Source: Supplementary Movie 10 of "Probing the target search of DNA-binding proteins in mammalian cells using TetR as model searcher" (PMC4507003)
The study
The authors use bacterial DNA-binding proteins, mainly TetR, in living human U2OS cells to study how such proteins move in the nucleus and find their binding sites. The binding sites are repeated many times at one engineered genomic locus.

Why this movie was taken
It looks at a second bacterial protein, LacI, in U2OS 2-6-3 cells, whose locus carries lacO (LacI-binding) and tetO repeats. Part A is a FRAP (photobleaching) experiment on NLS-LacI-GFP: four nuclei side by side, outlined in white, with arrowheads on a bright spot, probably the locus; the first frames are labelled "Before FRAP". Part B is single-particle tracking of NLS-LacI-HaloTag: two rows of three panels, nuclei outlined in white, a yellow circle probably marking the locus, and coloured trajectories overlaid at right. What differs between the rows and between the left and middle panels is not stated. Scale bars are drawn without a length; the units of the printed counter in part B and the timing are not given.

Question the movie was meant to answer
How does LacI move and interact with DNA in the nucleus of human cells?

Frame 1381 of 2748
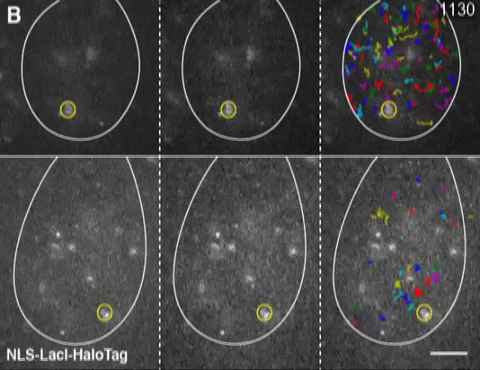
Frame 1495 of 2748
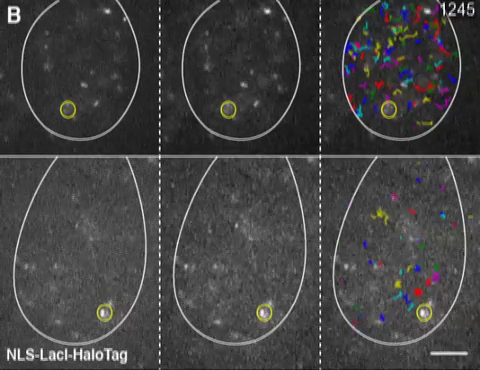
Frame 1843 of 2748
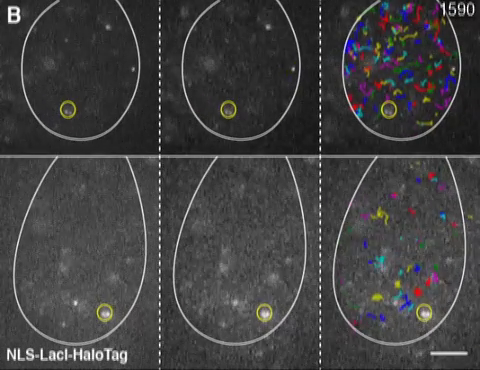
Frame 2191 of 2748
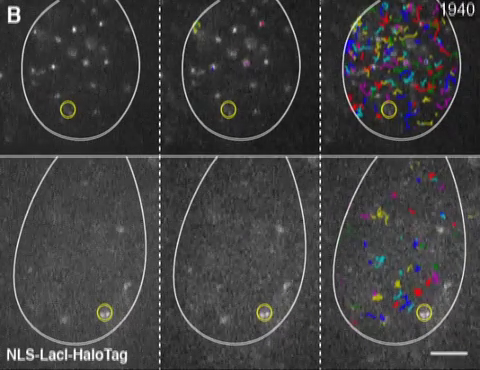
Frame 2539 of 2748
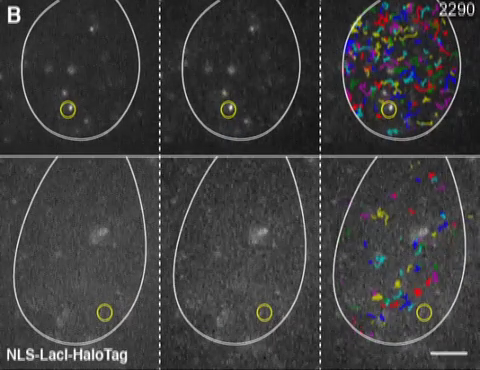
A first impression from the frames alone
Array signal is lost and regained in single steps, often at a new place within the circle. Seen: the lower array drops at counter 1140, refills at 1185, empties at about 2220 and refills at 2305. The upper array is empty at 2260-2275, holds a point from 2285 to 2455 and loses it by 2460. The regained points at 1185, 2285 and 2305 lie at different places within the circle from those lost, and the two nuclei change on unrelated schedules. Known: bleaching alone cannot restore signal, and an array offers many operators. Inference: single labelled LacI molecules from the mobile pool are probably replacing one another on different repeats, so this stretch may contain individual operator residence times. Array rotation, depth change or blinking could also contribute.

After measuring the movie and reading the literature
Single LacI molecules swap at their DNA target
In two cells, the glow of the bacterial protein LacI at an engineered stretch of repeated DNA sites fades or jumps off and comes back, in three checked cases at a different point, which fits single labelled molecules coming and going; the paper already plots these same on-off traces for both cells.

The tests that would settle the cause cannot be run here: there is no second-colour mark on the array, no IPTG and no change of laser power. What follows is therefore a description plus an inference.

Seen. In two of two nuclei a bright point in the circled locus is lost and another returns. For the three regains the reader named, the point appears within one 40 ms sample and lies about 4, 5 and 6 pixels from the one just lost, while a bound point moves about 0.2 pixel per sample. None of 250 random discs per nucleus shows such persistence, and the nuclei change independently.

Against the reader. Counting every event after counter 1100, only 7 of 15 onsets and 8 of 16 losses are abrupt. The upper loss before 2258 is a fade, and the lower circle is not empty at 2223-2298. Eleven of 15 events start at least 2 pixels from the last-ended point, but 14 of 15 start nearer to some earlier site than the chance median; the upper regain at 2278 sits 0.2 pixel from a point seen at 640-690. "A new place" means new relative to the last point, not new to the record. Overlap and track breaks blur these counts.

Explanation. Replacement of single labelled molecules remains the best reading of the three named regains, about 70%. It is helped by two separated points being present together. Against it, the paper's Fig. 4d shows a condensed locus only about 0.6-0.8 um wide, so the displacements span the whole array or reflect its motion; and re-use of sites leaves dye re-lighting open. Sharp spots away from the array stayed in most transition windows but dropped in one four-sample window, upper 2256-2275. Residence times cannot be drawn: bleaching and unbinding are not separated, and I found no bleaching time for this dye in the passages read.

Source paper. Supplementary Fig. 36f plots these very traces on a scale of 0 to 3 bound proteins. Matching hand-read points identifies both cells, r = 0.965 and 0.951, at exactly 8.0 ms per counter unit. Fig. 36b shows the scattered points as a projection, and the note remarks on LacI's greater activity at the array. Supplementary Fig. 35 concerns bleaching away from the array. The nearest opened work outside, PMC6765135, measures ensemble LacI affinity in yeast.

Verdict: partly confirmed, partly supported, and largely already plotted by the authors. Only the order of positions is left over, from two cells, without a marker.

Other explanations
1. Array motion, rotation or depth change. FOR: 8 of 15 onsets and 8 of 16 losses not abrupt; upper fade at 2233-2258; up to 1.1 px net drift; displacement comparable to array width in Fig. 4d; sharp off-array spots fell to 0.75 per frame in upper 2256-2275 (4 samples) from 3.09 before. AGAINST: sharp spots in the other windows stay within about 1.1-3.6 per frame; a co-present point stays while another changes. Dominant for the three regains about 13%; contributes to some fades, about 50%.
2. Blinking or re-lighting of a dye. FOR: 14 of 15 late onsets near an earlier site; the 2278 point matches one from 640-690; dim residual near the 1183 point. AGAINST: re-use is also expected if operators are clustered in few patches, and drift and track breaks inflate it; the 640-690 match is about 13 s apart. Dominant about 12%.
3. Molecules diffusing through. AGAINST: 0 of 250 discs per nucleus matches locus persistence. Under 5%.
4. Display artefact. AGAINST: intensity reproduces the paper's traces. About 1%.

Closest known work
PMC4507003 (opened; nearest): the same two cells' locus traces on a 0-3 protein scale. Left over: only the positions of successive events, which the paper shows merged in a projection.
PMC6765135 (opened in part): apparent in vivo Kd of LacI on 256x lacO in yeast is about 0.6 uM (abstract), and it cites E. coli times of 28 s (t_on) and 9.3 min (t_off); ensemble affinity, not single events in a mammalian array.
PMC5390046 (keyword opening without match; abstract only): single LacI tracking in bacteria.
PMC13069688 (not opened; abstract): LacI hinge-mutant binding kinetics.

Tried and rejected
Mean-in-circle intensity alone mixes molecules and haze. Fits with sigma of 3 px or more were not counted (all of lower 1140-1178 and 2163-2168). Event linking merges and splits tracks where points overlap, so its counts are bounds on quality, not kinetics; dwell-time fits were not attempted. A pre-existing folder "other8" could not be viewed. Searches found no other single-molecule LacI study on a mammalian array.

